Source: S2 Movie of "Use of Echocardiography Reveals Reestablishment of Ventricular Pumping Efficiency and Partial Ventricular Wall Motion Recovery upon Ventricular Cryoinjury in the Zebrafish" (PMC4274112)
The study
The authors set up 2D echocardiography to measure heart function in living, anaesthetised adult zebrafish. They use it to follow ventricular volume change and wall motion after local freezing injury (cryoinjury) of the ventricle, with the same fish imaged repeatedly.

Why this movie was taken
It shows one fish 7 days after cryoinjury; S1 Movie shows the same fish uninjured. It is a greyscale ultrasound view (50 MHz probe, no fluorescent marker), sagittal section, head to the right, ventral side up. The asterisk marks the injured ventricular apex. The ventricle's outer (epicardial) border is traced to obtain area, long-axis length and volume. The caption says the trace is magenta, but the last frame shows a green outline and axis with cyan measurement text. The paper uses green for systole in a figure. The ruler at right is in mm. Acquired at 48 Hz; no clock is printed. The fish strain is not stated for this movie.

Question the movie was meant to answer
How does the ventricle, including the injured apex, move and change size during the heartbeat 7 days after cryoinjury?

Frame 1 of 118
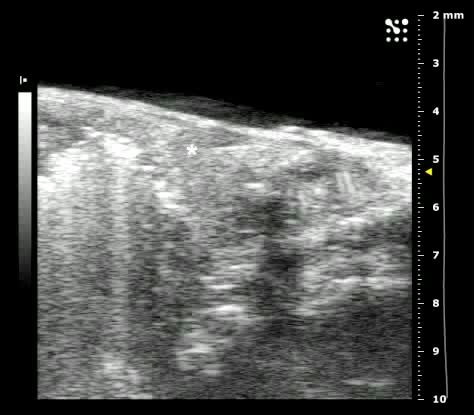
The zebrafish heart pumps blood in a single series: the thin-walled atrium fills the ventricle, and the ventricle ejects into the elastic bulbus arteriosus toward the gills. The ventricle has a thin compact outer wall around a sponge of muscle trabeculae, so each beat draws the wall inward and squeezes blood from between them. Tissue boundaries and scatterers make the echo contrast. Because trabeculae and nucleated red cells both scatter sound, the inner chamber is hard to define, which is probably why the outer epicardial border is traced.

Cryoinjury kills a patch of muscle at the apex. In other studies, by 7 days this patch holds inflammatory cells, fibroblasts and early matrix, while bordering cardiomyocytes divide; none of this is resolved here. Non-contractile tissue should move passively, so the movie tests how the apex moves and how much volume the whole ventricle displaces.

Here the injured apex (asterisk) lies under the ventral body wall, well under a millimetre from the skin echo, with the ventricle probably extending headward as mid-grey, speckled tissue beneath a thin bright interface. Darker zones deeper could be blood-filled spaces or acoustic shadow. One still frame cannot establish systole or diastole, or show whether the apex contracts.

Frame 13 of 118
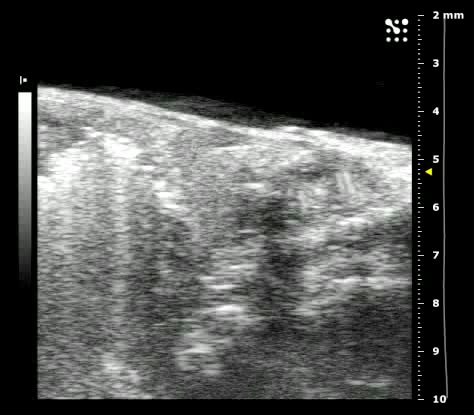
The ventricle's outer wall is still over this interval, but blood is probably still moving at its base. The thin interface on its ventral side and the strong echoes tailward of it keep their positions. The echo grain stays recognisable in the body wall and head tissue. It changes from frame to frame in two deeper places: a patch deep to the ventricle, where the atrium should lie, and a weak tongue running headward toward the expected bulbus. Nucleated red cells scatter sound, so moving blood should scramble grain in this way.

The headward tongue would fit the last of an ejection, when the wall has nearly finished shortening. The signal is faint, so this is only probable.

If each frame is one 48 Hz acquisition, about 0.25 s has passed. Anaesthetised adult zebrafish averaged 91 beats per minute in one study [PMC4390243], so slowed playback is possible. A still apex says nothing yet about lost contractility, because the uninjured wall is equally still.

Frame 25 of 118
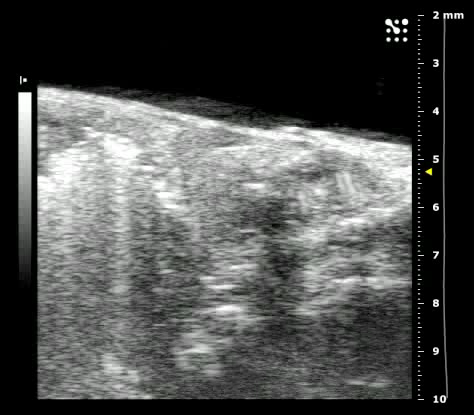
The ventricle is in a quiet part of its cycle, with neither clear ejection nor filling. The ventral interface and the strong echoes tailward of the ventricle stay in place, and the faint grain changes leading headward toward the presumed bulbus fade away after about frame 16. The grain still changes gently within the middle of the ventricle and in the presumed atrium, so blood, or muscle relaxing around it, is probably still shifting there.

A pause between the end of ejection and the start of filling would look like this: outflow has stopped and the atrium has not yet delivered its blood. The outer border alone cannot prove that phase.

About half a second has passed at one acquisition per frame, most of a cycle at 91 beats per minute. Slowed playback or anaesthetic slowing of the heart would both explain so little movement. The apex is no longer marked, because the asterisk appears only on the opening frames, and healthy wall still offers no motion to compare it with.

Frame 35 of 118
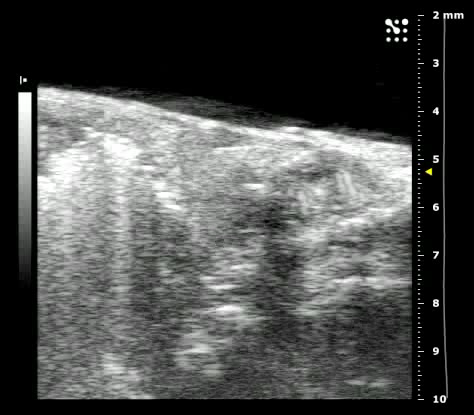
The ventricle begins to fill near the end of this interval. From about frame 31 the echo grain in the presumed atrium starts to scramble from one frame to the next, and the change spreads through the base of the ventricle toward its middle. Body-wall and head tissue do not do this, so the cause is probably blood leaving the atrium and entering the spaces between the trabeculae. No comparable change appears on the headward side, where the bulbus should lie.

The wall responds little so far. The thin ventral interface holds its depth and the outer border shows no measurable expansion, which is expected if inflow has only just started. In anaesthetised adult zebrafish most ventricular filling comes from atrial contraction, with an early-to-atrial inflow ratio near 0.2 [PMC4390243], so this sudden onset may be the atrial beat.

The earlier stillness therefore looks like the pause before filling. The injured apex remains untested, because filling has barely begun to load it.

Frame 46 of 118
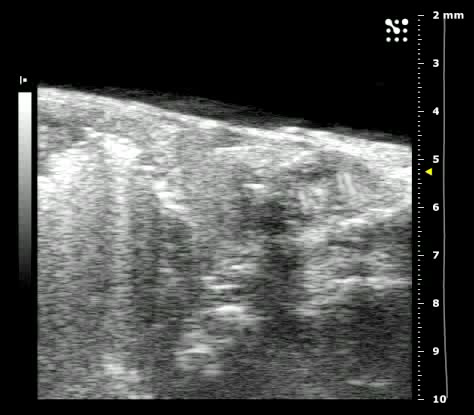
The ventricle is filling: blood runs from the atrium through its base and spreads among the trabeculae. The grain in a column from the presumed atrium into the middle of the ventricle is now almost completely renewed in each frame, while the body wall and head tissue keep theirs and the presumed bulbus stays quiet.

The tissue yields to this inflow. An echo deep within the ventricle moves about 0.06 mm away from the ventral body wall, which itself hardly moves over the interval. The ventricle is therefore probably lengthening toward its base, although its outer border is too faint to follow all round. The strong echoes tailward of it seem to join into one oblique line in the last frame, but that abrupt step coincides with a compression refresh and need not be wall motion.

The region near the presumed injured apex differs: its grain changes far less than in the ventricle's middle and base. Little blood may enter it, as expected if dead muscle and early repair tissue have replaced open trabecular sponge.

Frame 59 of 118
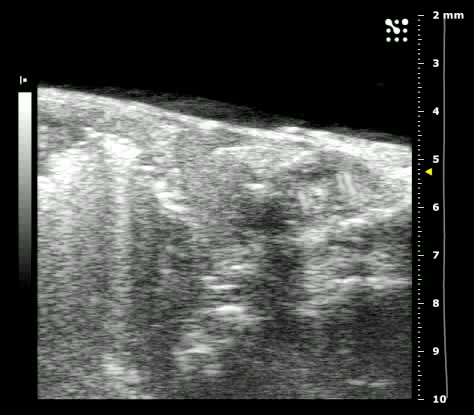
The ventricle finishes its main filling in this interval. Blood entering from the atrium keeps scrambling the grain at the base until about frame 52; the grain in the ventricle then becomes much steadier, with only the presumed atrium still changing strongly. The echo deep within the ventricle stays displaced away from the ventral body wall, so the ventricle appears to hold the volume it has gained.

This is the order expected at the end of diastole: inflow stops, the atrioventricular valve probably closes, and the full ventricle waits for its own contraction. The valve itself is not visible. No flow-like change has appeared toward the bulbus, so ejection has not started.

The low-echo zone headward of the base looks somewhat broader late in the interval, but slight echo fluctuation could do this. The darkening I noted near frame 35 accompanied the start of filling, so the two changes belong to different phases and do not mark repeated beats. The apical region still shows little grain change, in keeping with a poorly perfused injured patch.

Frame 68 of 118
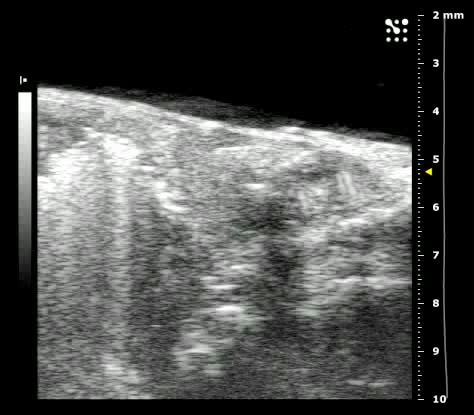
The ventricle rests in a filled state. The ventral interface, the strong echoes tailward of the ventricle and the deeper echoes keep their positions, and the echo within the ventricle stays in the deeper position it reached during filling.

The grain in the ventricle changes less from frame to frame than during inflow, so its blood is nearly still. The presumed atrium keeps changing, perhaps as it begins to refill from the sinus venosus. The frames are not copies of one another, which excludes a held image; a short stillness is expected between the end of inflow and the opening of the outlet valve.

About 1.4 s has passed at one acquisition per frame, yet only one filling has occurred. At 91 beats per minute [PMC4390243] two beats should have passed, so playback is probably slowed, although a strongly slowed heart would also fit. The still apex tells little here, because the healthy wall is resting too.

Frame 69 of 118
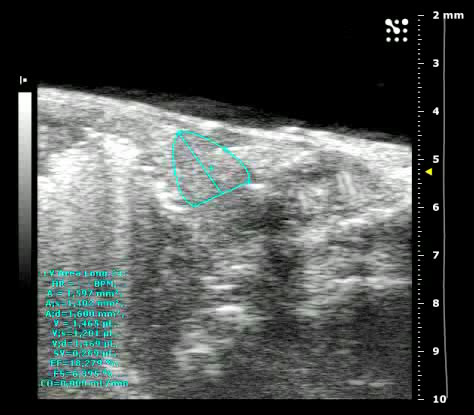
The ventricle did not visibly move in this step; what changes is that the authors' outline shows where it lies. Its epicardial border forms a cone whose tip, presumably the injured apex, points ventrally and tailward just beneath the body wall, and whose broad base faces deeper and headward. The strong echoes I followed lie outside its tailward wall. The low-echo zone lies mostly outside it, headward of the base. That is where the bulbus arteriosus lies in a labelled recording of another fish from this study; the atrium lies directly deep to the base.

The ventricle's current volume reads about 1.465 µl against 1.469 in diastole, so it is almost fully filled. The printed systolic volume, 1.201 µl, gives a 0.269 µl stroke and 18% ejection fraction, with only about 6% fractional shortening. The same fish before injury reads 41% and 13%, so this is a weak beat for this animal. Lost apical muscle could contribute, as could a different depth of anaesthesia. Zero cardiac output reflects the missing heart rate, not absent flow.

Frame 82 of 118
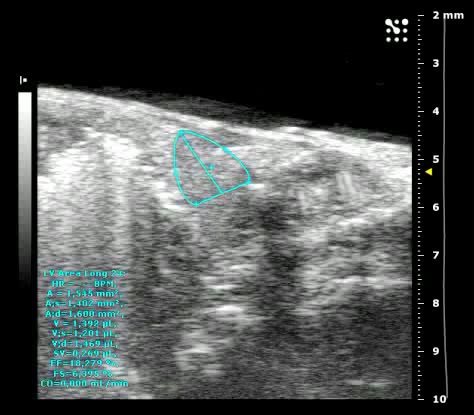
The ventricle is now in systole: its muscle tightens and expels blood into the bulbus. The grain in the low-echo zone headward of the base, quiet throughout filling, now changes from frame to frame in a tongue leading out of the ventricle, as moving blood should make it do. Within the ventricle, the echo that moved away from the body wall during filling starts to return.

Traced volume falls from 1.465 to 1.392 µl and area from 1.597 to 1.545 mm², about a quarter of the printed stroke volume. The presumed injured apex and the tailward corner of the base each move about 0.03 mm, the apex headward and the corner ventrally, while the headward corner stays put. A passive apex drawn along by contracting muscle could move like this, but the shifts are close to the pixel limit.

The volume falls at a nearly constant rate, so the outline may be partly interpolated between traced end-points. At this rate the full stroke would take nearly 50 frames, about 1 s at 48 Hz. That is very long for systole, so slowed playback is likely.

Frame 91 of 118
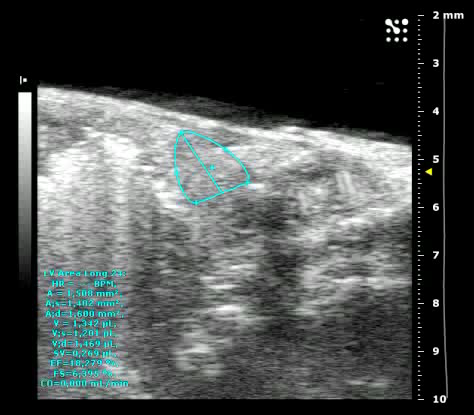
The ventricle is about halfway through ejection, its living muscle still shortening and pushing blood into the bulbus. The grain along the outflow path headward of the base keeps changing strongly, so outflow continues, and the echo within the ventricle moves closer to the ventral body wall again. Traced volume falls from 1.392 to 1.342 µl, so about 47% of the printed stroke volume has left since diastole. Area drops about 2.4%; if the software uses the standard area-length formula, length and width each shrink by roughly 1.2%. The chamber would then be both shortening and narrowing rather than collapsing in one direction.

The tailward corner of the base rises slightly toward the apex and the headward corner draws in a little. The presumed apex moves only about 0.02 mm, without bulging outward. A stiff or tethered injured patch could behave this way.

The traced volume still falls at the same rate as before. Ejection normally speeds up and then slows, so the outline is probably interpolated and measures total displacement better than the timing of contraction. The moving blood is the better sign that ejection is under way.

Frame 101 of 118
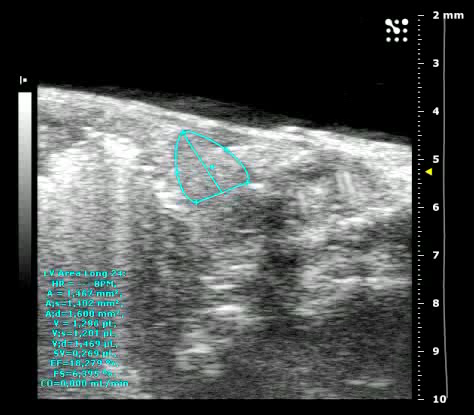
The ventricle is about two-thirds of the way through its traced ejection, and the flow of blood into the bulbus is waning. The grain along the outflow path headward of the base changes less and less over these frames, while the echo within the ventricle has moved most of the way back toward the ventral body wall. The sponge of trabeculae is probably shortening with the outer wall; expansion of the bulbus cannot be made out.

Traced volume falls from 1.342 to about 1.286 µl and area from 1.508 to 1.467 mm², so roughly 68% of the printed stroke volume has left since diastole. The presumed injured apex shifts headward by about 0.03 mm and the tailward wall follows slightly, while both corners of the base hold nearly still. Surviving muscle could be pulling a passive scar inward, or some apical muscle may still contract; the trace cannot tell these apart, but it shows no outward bulge.

The traced volume still falls at a steady rate although the outflow is fading. That mismatch supports an interpolated outline, which would hide the normal slowing late in ejection.

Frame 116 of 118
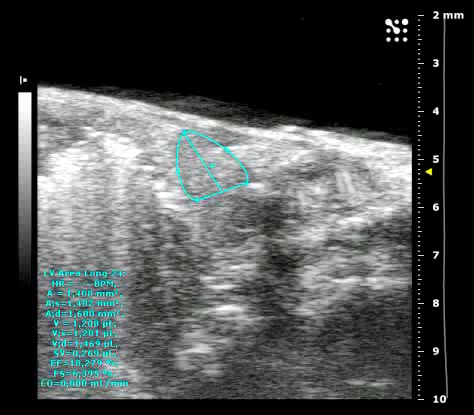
The ventricle reaches the end of ejection: outflow stops before the trace does. The grain along the path to the bulbus settles to its resting level by about frame 105, and the echo within the ventricle, already back near its pre-filling depth, moves little further. Late in the interval the grain inside the ventricle begins to change gently again, which could be muscle starting to relax or blood shifting among the trabeculae.

Traced volume falls from 1.286 to 1.208 µl and area from 1.467 to 1.408 mm², so about 97% of the printed stroke volume has left. Under the area-length formula, the long axis shortens by roughly 2% over this interval. The presumed injured apex moves inward by about 0.03 mm, the tailward corner of the base by 0.04 mm and the headward corner by 0.02 mm. An apex moving inward without bulging fits either passive pulling by neighbouring muscle or remaining apical contraction.

The 1.2 µl still inside the trace is not all blood. The epicardial outline also encloses compact wall and trabeculae, whose volume changes little, so the 18% ejection fraction probably understates the fraction of blood expelled.

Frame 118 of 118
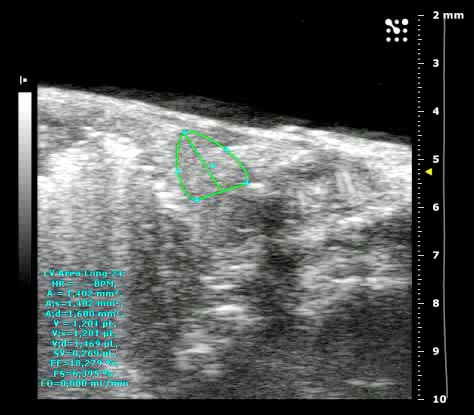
The ventricle has reached the authors' end-systole. Its area now equals the printed systolic value, 1.402 mm², and the outline switches to the colour the paper uses for systole. The tissue itself does not visibly change. That switch suggests the authors traced this frame and the software filled in earlier outlines, which would explain the steady decline. The two end-points therefore carry most of the measurement, and the gradual apical movement of the trace is not independent evidence of how the apex moves.

Across the beat, area falls about 12%. With the 18% volume loss, the area-length formula gives roughly 6% shortening and 6–7% narrowing, so the ventricle contracts modestly in both directions. The apex ends slightly inward with no bulge, consistent with a passive patch pulled by healthy muscle or with partial contraction. Before injury the same fish read 41% ejection fraction from a smaller diastolic volume, 0.822 µl, so the ventricle now appears larger and empties less. Injury fits that change; section plane and anaesthesia could add to it. The movie ends before the next refilling.

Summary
The ventricle fills with atrial blood, then its outer wall and trabeculae shorten together to eject through the bulbus toward the gills. One slow beat can be followed, mainly because moving blood scrambles the echo grain. Outflow may be ending in frames 1–15 (up to 0.3 s at 48 Hz). After a pause, blood enters from the atrium in frames 31–52 (0.65–1.1 s), and an echo within the ventricle moves about 0.09 mm deeper. The filled ventricle rests until frame 68 (1.4 s). Blood then leaves toward the bulbus in frames 69–105 (1.4–2.2 s), the echo returns, and traced volume falls from 1.465 µl to 1.201 µl at frame 118 (2.4 s). A cycle lasts about 90 frames, or 32 beats per minute at 48 Hz, against 91 in other anaesthetised adults [PMC4390243], so playback is probably slowed.

The asterisk, shown only in frames 1–3, lies inside the later outline near its tip.

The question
The movie answers this largely. Between the authors' end-points the ventricle's outer volume falls from 1.469 to 1.201 µl: a 0.269 µl stroke, 18% ejection fraction and 6.4% fractional shortening. The same fish uninjured (S1 Movie) went from 0.822 to 0.482 µl: 0.340 µl, 41% and 13%. The injured ventricle therefore appears larger and empties less. Section plane and anaesthesia could add to the difference, and one beat per movie is traced.

The traced apex moves headward by about 0.10 mm from frame 69 to 118, without bulging. The steady decline suggests that the outlines are interpolated, and tissue beside the apex moved only about 0.03 mm during filling, mostly with the body wall. This fits a passive or weakly contracting patch. Inflow, outflow and the deep ventricular echo confirm the beat; true heart rate is not available.

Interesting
1. During filling, the grain in the apical third of the injured ventricle hardly changes (frames 32–53), whereas most of that third is scrambled in the uninjured recording. Blood may no longer enter the injured apex, because dead muscle, fibrin and early matrix fill the spaces between trabeculae. I am moderately confident of the contrast, less of its cause; a different section plane or compression could contribute. Contrast-enhanced or Doppler imaging with histology would test it.

2. The headward corner of the base moves only about 0.05 mm (frames 69–118), against nearly 0.3 mm in the uninjured trace. The injury may extend along that wall, or post-operative adhesions may tether it. Confidence is low, because both depend on hand-traced end-points. Speckle tracking and sham-operated fish could separate these.

3. The 1.2 µl left at systole includes muscle, so 18% probably understates the fraction of blood expelled, and wall swelling after injury could lower it further without weaker contraction. I am confident of the principle, not its size. The larger diastolic volume could be dilation or swelling; measuring tissue volume by micro-CT would tell.

